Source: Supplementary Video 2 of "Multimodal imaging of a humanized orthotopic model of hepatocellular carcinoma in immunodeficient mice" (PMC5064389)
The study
The authors inject luciferase-expressing human hepatoma cells (Huh-7-Luc) into the liver of immunodeficient NMRI-nu mice and examine the resulting tumour model with several imaging methods, including bioluminescence, MRI, microtomography, ultrasound and endomicroscopy.

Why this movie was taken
It is the healthy-liver recording that goes with a similar recording of a liver tumour (Supplementary Video 1). It was made in vivo by probe-based confocal laser endomicroscopy; the paper reports this imaging on livers at day 14 after cell injection. It is not stated whether this liver came from an uninjected mouse or was a healthy area of an injected one. There is one greyscale panel, a circular field of view marked Cellvizio. The contrast agent, if any, is not given in the available text, so what brightness reports is uncertain. No clock is printed and the frame interval is not given; many frames are repeats. Scale bar 20 µm.

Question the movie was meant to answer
What do the parenchyma and vessels of healthy liver look like with this method, for comparison with tumour?

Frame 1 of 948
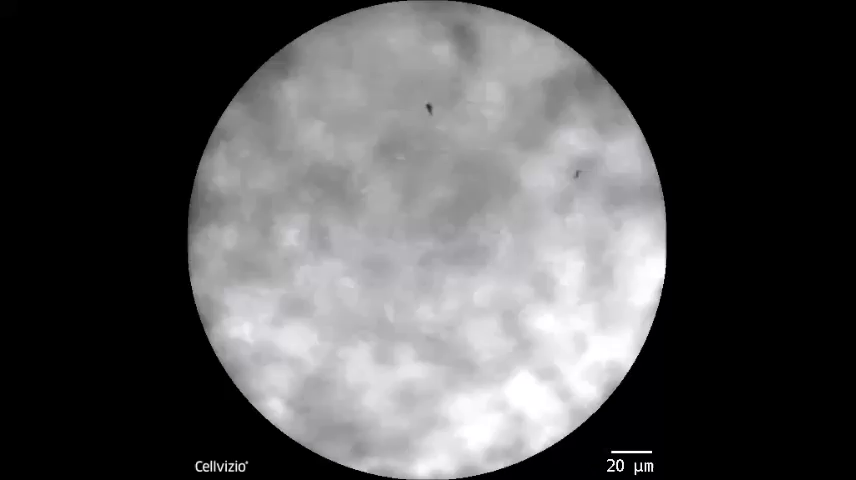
Healthy liver is built from plates of hepatocytes separated by sinusoids. Reconstructed mouse liver gives a hepatocyte volume near 5,100 µm³, roughly 17–21 µm across, and sinusoids about 10 µm wide (PMC3996365). Portal and arterial blood mix in these channels and drain toward central veins. From other work, the sinusoidal endothelium is fenestrated, so plasma reaches the hepatocytes through the space of Disse and small dyes leave the blood easily. The recording asks how this order looks in the living animal, as a reference for tumour.

At this moment the parenchyma shows no resolved plates or open vessels. It forms a mosaic of brighter patches, many about 10–20 µm across, with dimmer gaps; compression hides finer texture, so patch borders are not reliable. In the companion tumour recording, branching vessels are dark tubes against brighter tissue, so signal here probably also lies mainly in the parenchyma. That matches nude-mouse liver some time after fluorescein, when hepatocytes are bright and vessels dark (PMC5396307), but the agent here is unknown. The bright patches are then probably hepatocytes or small groups of them, and some gaps sinusoids. The brighter side may reflect probe contact or depth, and the tiny, sharp dark specks are more likely probe defects than cells.

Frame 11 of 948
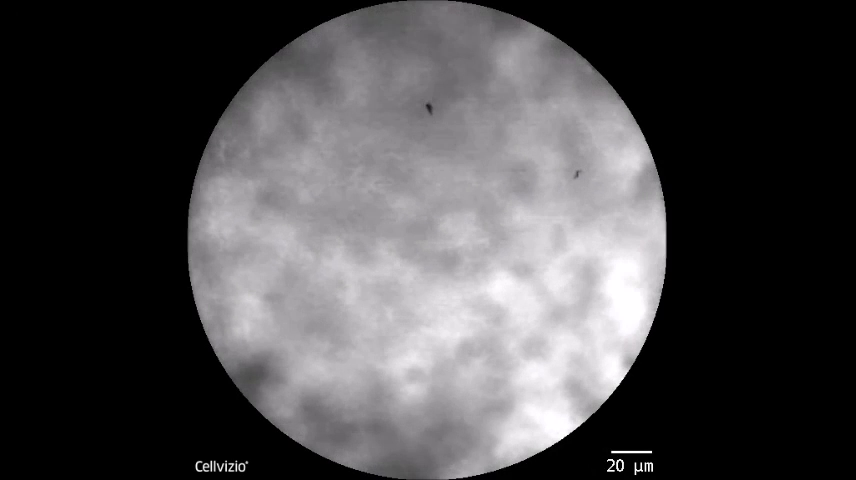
The liver slips beneath the probe as one piece, carried by breathing or a movement of the probe tip and not rearranging its cells. Bright patches and dim gaps first shift together by roughly 10 µm, then the same sheet slides about 40 µm further the same way, bringing adjoining parenchyma into view. It then holds nearly still. The sharp dark specks stay fixed while the tissue moves, which strengthens the reading that they belong to the probe.

The newly viewed parenchyma has broad dark areas at its margins and dim spots about 10 µm across within brighter tissue. If hepatocytes hold the signal, these spots could be sinusoids cut across, which are about this wide, or nuclei excluding signal. The slight overall dimming more likely reflects changed contact or depth than dye leaving the cells, and no blood flow can be followed.

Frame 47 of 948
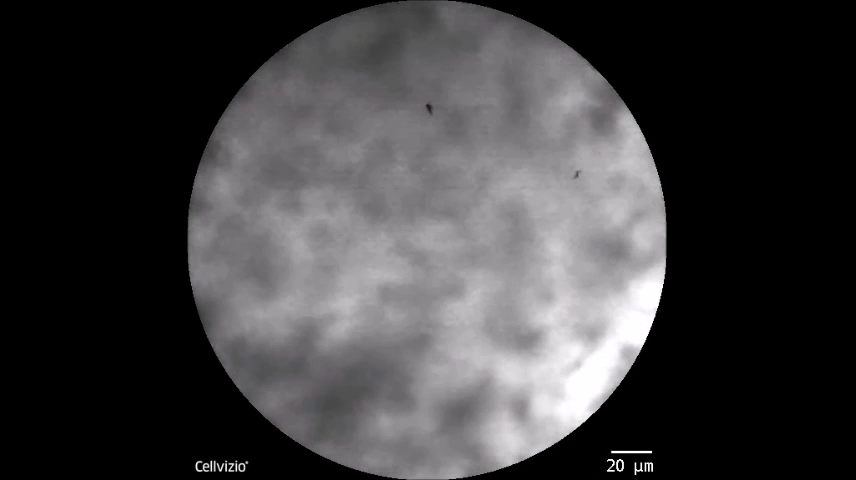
The liver is again sliding beneath the probe as a coherent sheet, bringing adjoining parenchyma into view. The tissue barely drifts at first, then moves in uneven steps, covering roughly 45 µm in all, about two hepatocyte widths. Passive motion from breathing or probe movement explains this better than cell movement, since neighbouring structures keep their spacing while they travel.

The 10 µm dim spots move with the surrounding tissue, so they are not blood cells passing through. One lies inside a bright ring, which fits a nucleus excluding signal from a hepatocyte, although a cross-cut sinusoid remains possible. A dim lobe about 25–30 µm wide also keeps its outline as it moves. It is somewhat large for one mouse hepatocyte, so a small vessel or a few weakly labelled cells fit better.

A very bright zone now fills one margin. It may be signal-rich parenchyma or closer probe contact; a vessel is less likely if vessels are dark, as in the companion tumour recording. No flow is resolved.

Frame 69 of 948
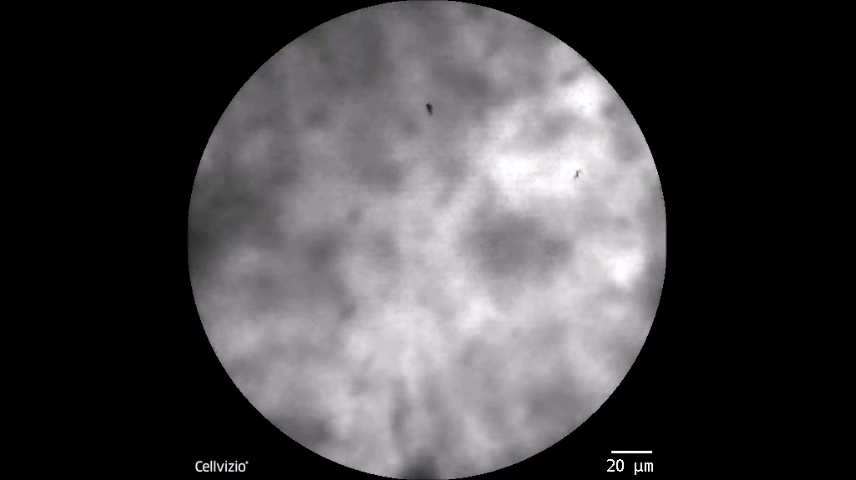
The liver keeps sliding passively as a sheet, carrying the very bright tissue from the margin well into view. The parenchyma moves in bursts, roughly 105 µm in all, then comes truly to rest, drifting only 1–2 µm between successive images. Breathing or probe movement remains the likely cause, since neighbouring structures travel together.

The bright zone moves with its neighbours and stays bright, so it belongs to the tissue and is not mainly a probe-contact effect. It extends as a band roughly 10 µm wide around a dim patch about 50 by 30 µm. With signal mainly in the parenchyma, the band is probably bright hepatocytes and the patch an obliquely cut vessel or a group of poorly labelled cells; it is too large for one hepatocyte. A dye-filled sinusoid is a weaker reading of the band, because vessels in the companion tumour recording are dark. The band later loses definition around the patch, probably because the optical plane shifts. No passing blood cells are resolved.

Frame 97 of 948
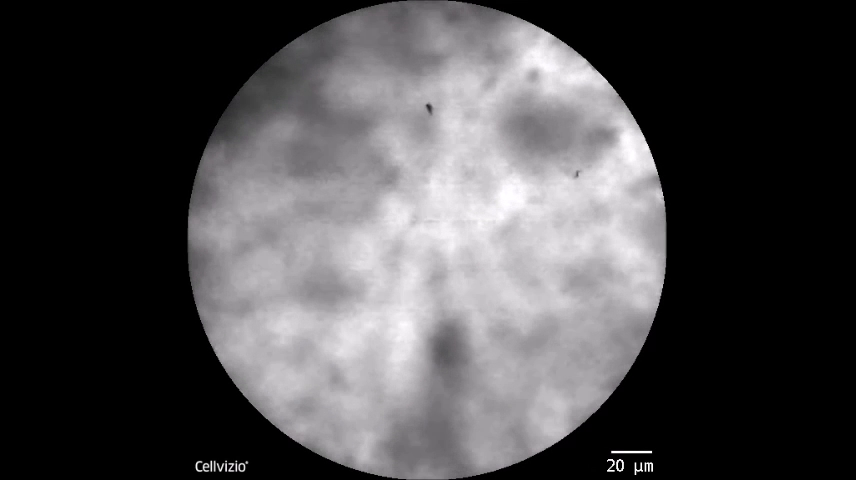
The parenchyma barely drifts at first, then slides passively by about 60 µm, mostly in the second half of the interval. The dim patch and a darker spot entering from the opposite margin travel the same way by nearly the same distance, so the tissue moves as a sheet beneath the probe.

The patch stays dim and keeps its two lobes, one roughly 40 µm across and one about 15 µm, so its low signal belongs to the tissue. Its size suits a few weakly labelled hepatocytes or an obliquely cut vessel. A 6 µm dim spot beside it keeps pace with the tissue, which fits a nucleus better than a cell carried in blood.

The newly exposed dark spot, about 20 by 25 µm, continues into a dim tract that widens away from it, beside a brighter streak. This could be a vessel whose contents give little signal, larger than a sinusoid, but a fold or poorly labelled parenchyma remains possible. No wall or flow is resolved.

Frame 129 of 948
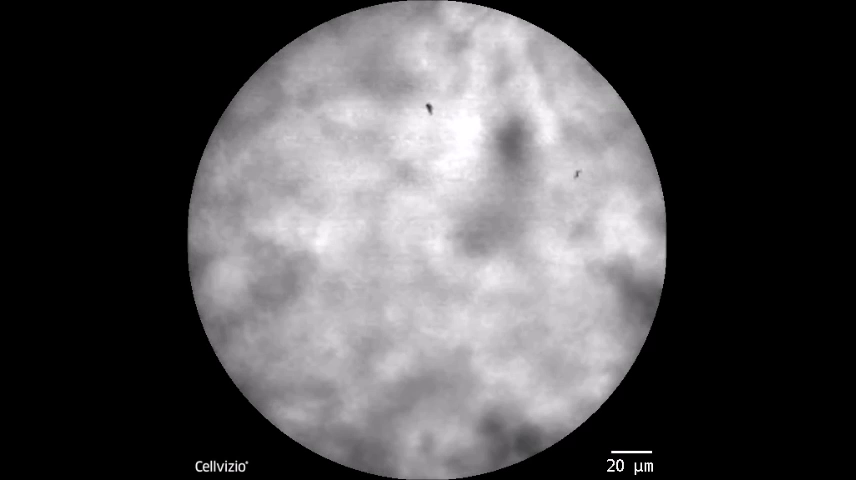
The liver again slides passively under the probe, by about 110 µm. It moves in small steps with pauses, then covers nearly half the distance in the last stretch. The two-lobed dim patch is carried out of view while the dark spot and its dim tract cross the field.

The tract is now visible whole, and it does not keep widening as the last note suggested. It closes in a blunt end, making a dim body about 70 µm long and 20–35 µm wide. Because vessels are dark in the companion tumour recording, it is probably a small vessel dipping out of the optical plane, though a group of poorly labelled hepatocytes could look alike. Bright strips flank its dark end and converge beyond it around a smaller dim spot. They may be cell plates running alongside a vessel, the arrangement expected near a vein.

Newly exposed parenchyma includes a bright patch about 30 µm across with a dim centre, possibly one or two hepatocytes and a nucleus. No flow is resolved.

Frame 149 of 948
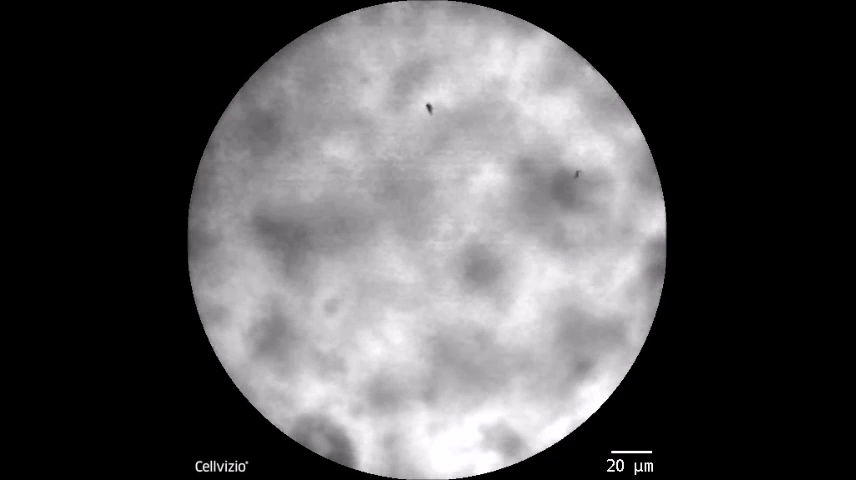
The liver keeps sliding passively under the probe, by about 130 µm. It moves fastest at first, slows, then speeds up again for a time. The two-part dim tract leaves the field. The round spot and the dark patch that follow it keep their spacing of about 40 µm, so this part of the tissue is not visibly deforming.

The newly exposed parenchyma contains several separate dim bodies. One is nearly round and about 20 µm across within a brighter surround. With signal mainly in hepatocytes, these are probably small vessels cut across or obliquely, since healthy vessels can appear as dark round or linear outlines with this method (PMC5396307); single weakly labelled hepatocytes of similar size remain possible. Their fading toward the end probably reflects a shift in depth.

A small dim spot, about 8 µm wide inside a brighter ring, travels with its neighbours. It fits a nucleus in a signal-containing hepatocyte, though a cross-cut sinusoid of similar width remains possible. No blood flow is resolved.

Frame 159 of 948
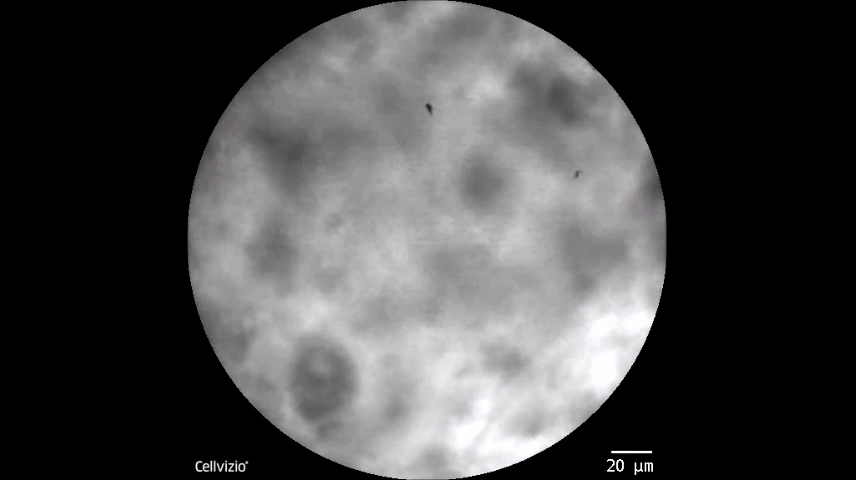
The liver slides passively by about 40 µm, mostly in the middle of the interval, then nearly stops. The rounded spot, the dark patch and the tract travel together, so the parenchyma again moves as a sheet.

This motion brings fully into view the best-defined body so far, a dim oval about 30 by 40 µm holding a brighter spot roughly 8–10 µm across, off centre. The inner spot travels with the oval and keeps its place, so it is fixed in the tissue and is not a passing blood cell. The oval is about twice as wide as a mouse hepatocyte, so one cell with a bright nucleus is unlikely. A small vein in cross-section fits better, because vessels are probably dark here, with the spot perhaps an attached cell or tissue at its edge. A few poorly labelled cells remain possible.

The dim-centred rings I read as hepatocyte nuclei are therefore not contradicted by this body. The latest of those rings also nearly fades away here, probably with a change in depth. No flow is resolved.

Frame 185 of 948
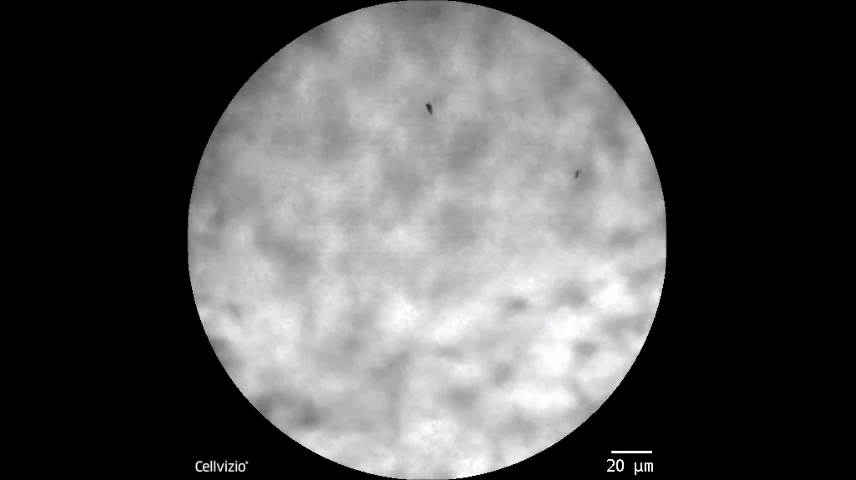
The liver first slides passively, then abruptly presents different parenchyma. The dim oval travels about 10 µm, pauses, then covers roughly 50 µm more, fastest at the end. It disappears in the final step, too large a change to follow, so a fast slip or a jump in depth is likelier than loss of the structure. Just before, the oval leans and its spacing from the round spot shortens by nearly 10%. Scan distortion during fast motion could cause this, so it does not establish tissue strain.

The oval's inner spot fades before the oval does, as expected if focus leaves a compact object while staying within a larger body such as a vessel.

The new parenchyma is brighter and more finely mottled, with dim spots about 10 µm across, several spaced 20–30 µm apart in bright tissue. That spacing suits one nucleus per signal-containing hepatocyte, but sinusoids, themselves about 10 µm wide and branching every 20–30 µm (PMC3996365), would repeat similarly. No blood flow is resolved.

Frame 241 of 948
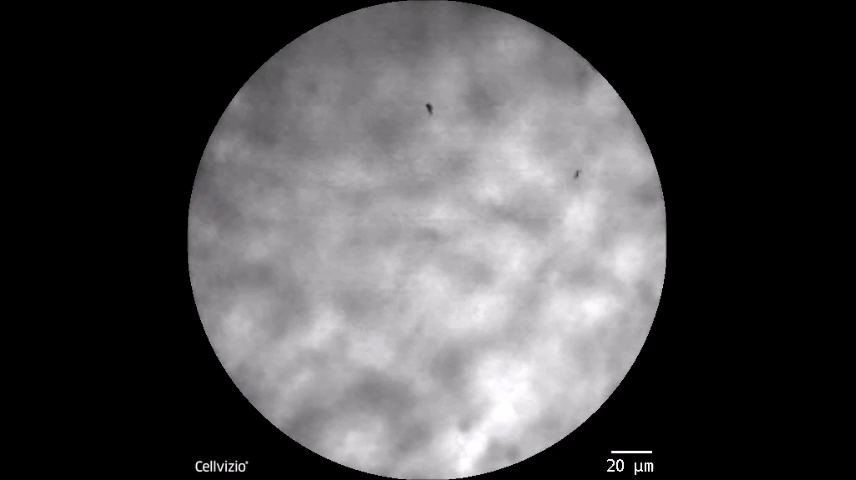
The liver first slips quickly beneath the probe, then settles over new parenchyma. The earlier, finely mottled region gives way to tissue smeared by fast motion, and the two cannot be matched. After that, the bright patches can be followed: they travel together by several tens of micrometres in shrinking steps, and finally almost stop, moving about a micrometre or less between images. Their shared slowing fits passive tissue motion coming to rest after a breath or probe movement, and the rest lasts many images.

The settling parenchyma contains bright patches about 20–35 µm across, the size of one or two hepatocytes, separated by dimmer gaps. Two dim spots about 10 µm wide become joined into a short tract between patches, which later blurs slightly. A small depth change could reveal a sinusoid between signal-containing hepatocytes this way. This cautions against my reading of similar spots elsewhere as nuclei. The tract could also be weakly labelled cytoplasm, and no blood flow is resolved.

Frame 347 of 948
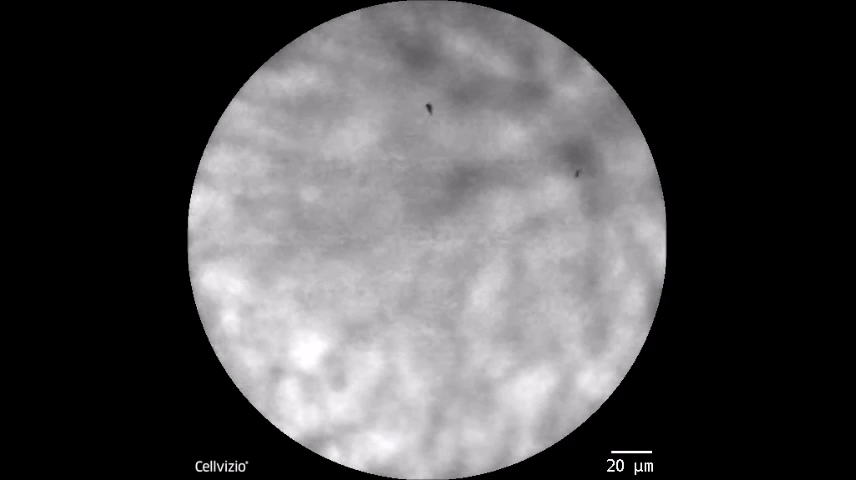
The liver keeps sliding passively under the probe, and a branching vessel comes into view. After nearly resting, the parenchyma moves by roughly 150 µm, slows, then shifts by about 160 µm in one rapid burst, remaining traceable as a sheet.

During the slower stretch, the parenchyma shows a straight, narrow dim tract, about 10 µm wide and at least 60 µm long, between brighter strips. It travels with a neighbouring bright zone and a tiny dim spot inside it, so it is a fixed structure. Its shape and width suit a sinusoid between signal-containing hepatocyte plates, although its contrast is only about 5%.

The burst then carries in a dark hub joined by at least two dim arms, about 15–20 µm wide, wider than a sinusoid. They keep their branched form while crossing the field, so this is probably a small vein and its tributaries. Bright and dim strips fan out around the hub, as plates and sinusoids do around a central vein; similar views occur in nude-mouse liver (PMC5396307). Fast motion may stretch the strips, and portal and central vessels cannot be told apart. No flow is resolved.

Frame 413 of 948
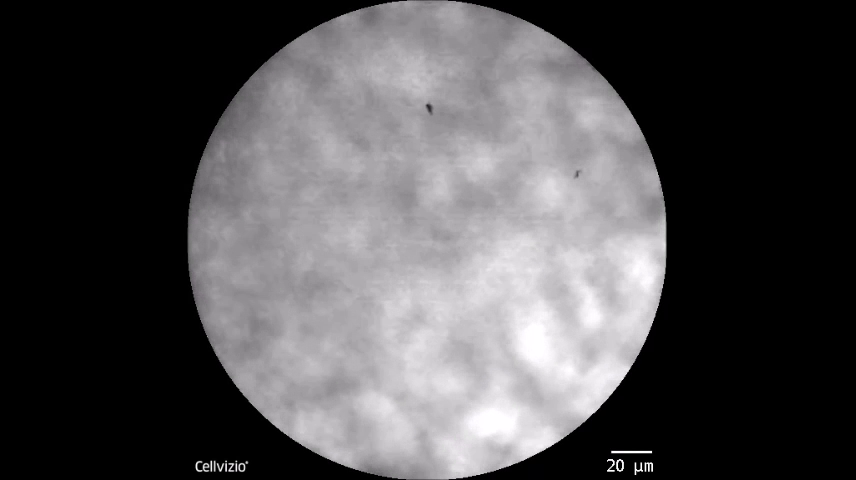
The liver is carried passively past the probe, slows, then slips again. The parenchyma travels roughly 130 µm in uneven, shrinking steps, drifts more slowly for about 20 µm, then slides about 75 µm in a final burst. The same bright bodies can be followed across that burst, so it exposes adjoining tissue and is not a jump to an unrelated plane. Bright and dim neighbours largely keep their spacing, so the cells are not rearranging.

A bright strip in the previous region, about 15 by 30 µm, keeps its elongated outline through the early slide, so motion alone did not create it. It could be one or two hepatocytes in a plate. During the slowdown, a bright patch about 20 by 30 µm, the size of one or two hepatocytes, also persists with dimmer tissue around it. Both suit signal-containing cells, since vessels are probably dark here.

The final parenchyma is hazier on one side and has dim spots about 10 µm wide between bright patches elsewhere. These could be sinusoids or nuclei, and no blood flow is resolved.

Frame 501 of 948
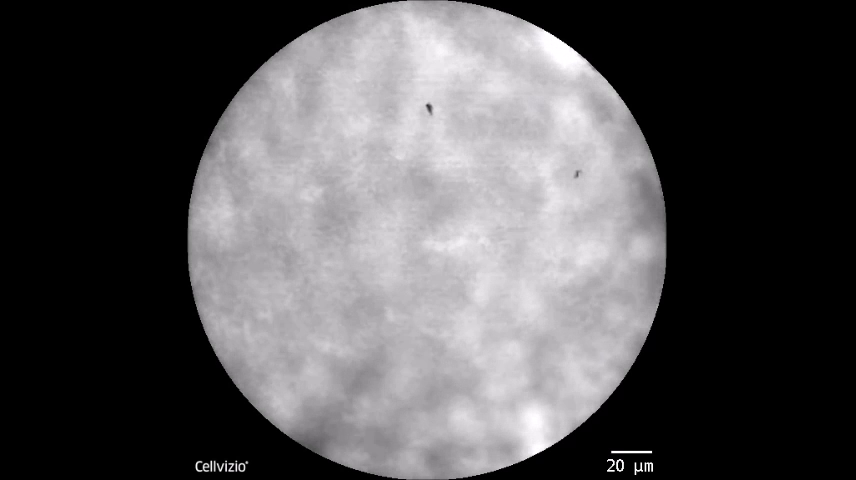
The liver slides passively under the probe, rests, then slips the other way. The parenchyma first moves as a sheet by roughly 110 µm in shrinking steps, then stays within a few micrometres for some 40 frames, a real rest. It finally slides about 55–65 µm with its crosswise component reversed. This resembles a breath or a change in how the probe is held.

During the rest, the parenchyma keeps a bright surround about 30–35 µm across with a dim centre of roughly 8 µm. This fits signal-containing hepatocytes around a nucleus or a cross-cut sinusoid. Meanwhile, a dim area on the hazy side darkens by about a quarter while its neighbours barely move or change. It then travels with the tissue in the final slide, so it is a tissue structure, probably a small dark vessel or poorly labelled cells coming into focus; a change in vessel contents is not excluded.

The final parenchyma is more evenly bright, with blurred patches and no clear plates. It brightens during the slide itself, which favours changed depth or contact over new dye uptake. No blood flow is resolved.

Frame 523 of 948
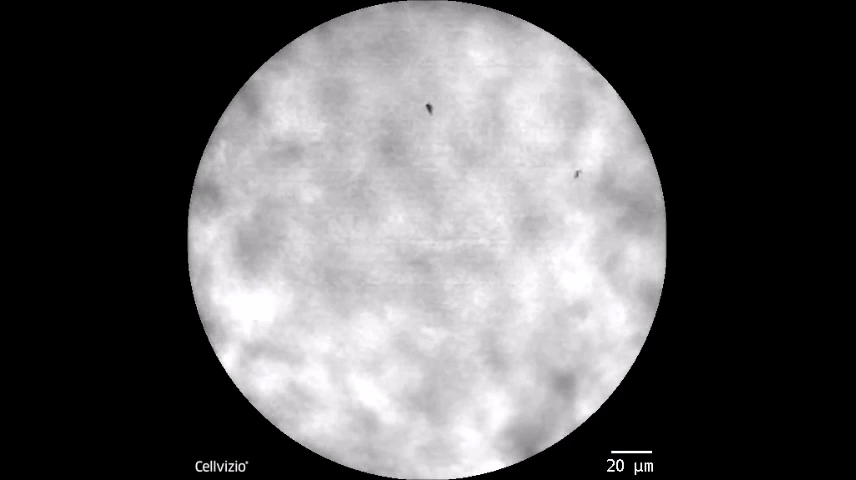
The liver slides about 80 µm as a sheet in successive steps, pauses only briefly, then slips again by about 25 µm in a somewhat different direction. In this last slip, bright patches and dim bodies across the field travel together, so the parenchyma shifts as a unit, probably with breathing or probe movement.

The last slip brings a very bright patch, about 30 by 20 µm, fully inward from the margin beside a dim body of similar size. The bright patch suits one or two signal-containing hepatocytes. The dim body could be a small vessel, which is probably dark here, or weakly labelled cells. A curved dim tract about 8 µm wide between bright patches suits a sinusoid among signal-containing hepatocytes. The tissue brightens during the slip, favouring changed depth or contact over dye uptake.

Fine texture near the centre stays fixed while tissue passes, so it probably belongs to the probe; fine mottling in earlier notes should not be read as cellular detail. No blood flow is resolved.

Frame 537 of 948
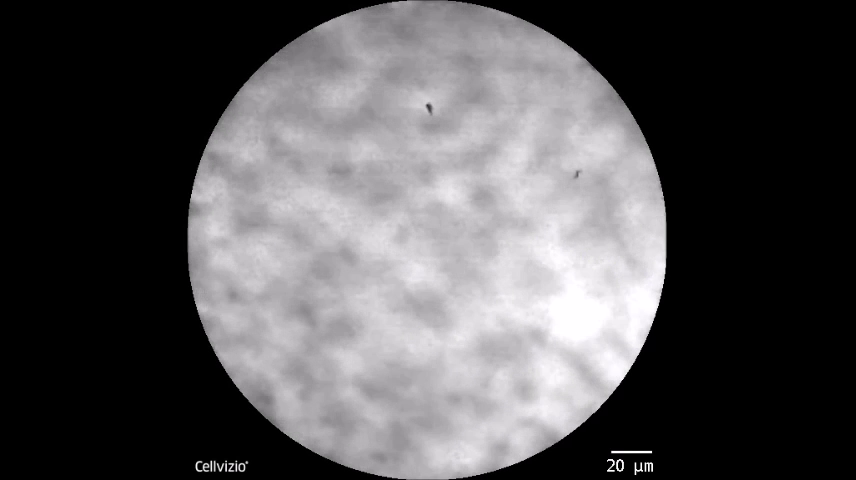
The liver again slides passively beneath the probe, faster and faster, by about 50 µm, then about 55 µm, then through a step too smeared to follow, and finally about 40 µm. Over the last stretch, four dim spots and a very bright zone travel together, with spacings changing by no more than about 15%, which scan distortion could explain, so the cells show no clear rearrangement.

The dim spots lie roughly 15–30 µm apart, which suits either nuclei of neighbouring hepatocytes or sinusoids between plates. Two look elongated, reaching 15–20 µm, but structures across the whole field are drawn out the same way at the height of the motion, so their length is probably distortion and does not choose between these readings.

The bright zone now shows a patch about 30 by 23 µm, one or two hepatocytes in size, beside roughly parallel dim strips about 6 µm wide. That pattern modestly supports signal-containing plates with sinusoids between them. The overall dimming probably reflects depth or contact, and no blood flow is resolved.

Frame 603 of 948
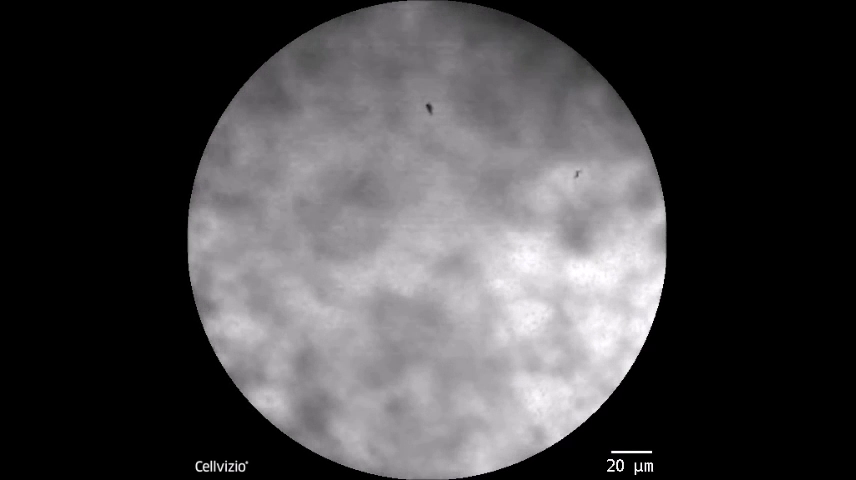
The liver slides passively under the probe, and a broad dim channel crosses the field. The channel does not lengthen: the tissue carries it in from the margin, end first, until at least 130 µm is in view, and then out of the opposite margin. It keeps its slightly bulging outline, is about 25 µm wide at half depth and is some 20–25% darker than its surroundings. That width exceeds a sinusoid, and vessels in the companion tumour recording are dark tubes, so this is probably a small vein beside signal-containing hepatocytes. Its blurred far end suggests that it dips out of focus. No wall or flow is resolved.

Beside it, the parenchyma shows rounded bright bodies about 20–30 µm across, two separated by a gap of roughly 7 µm. This supports bright hepatocytes, alone or in pairs, with sinusoids between them. In the last step, bright bodies and dim spots travel together by about 65 µm without visible rearrangement. The dim margin stays in place meanwhile, favouring uneven probe contact or depth over weakly labelled tissue there.

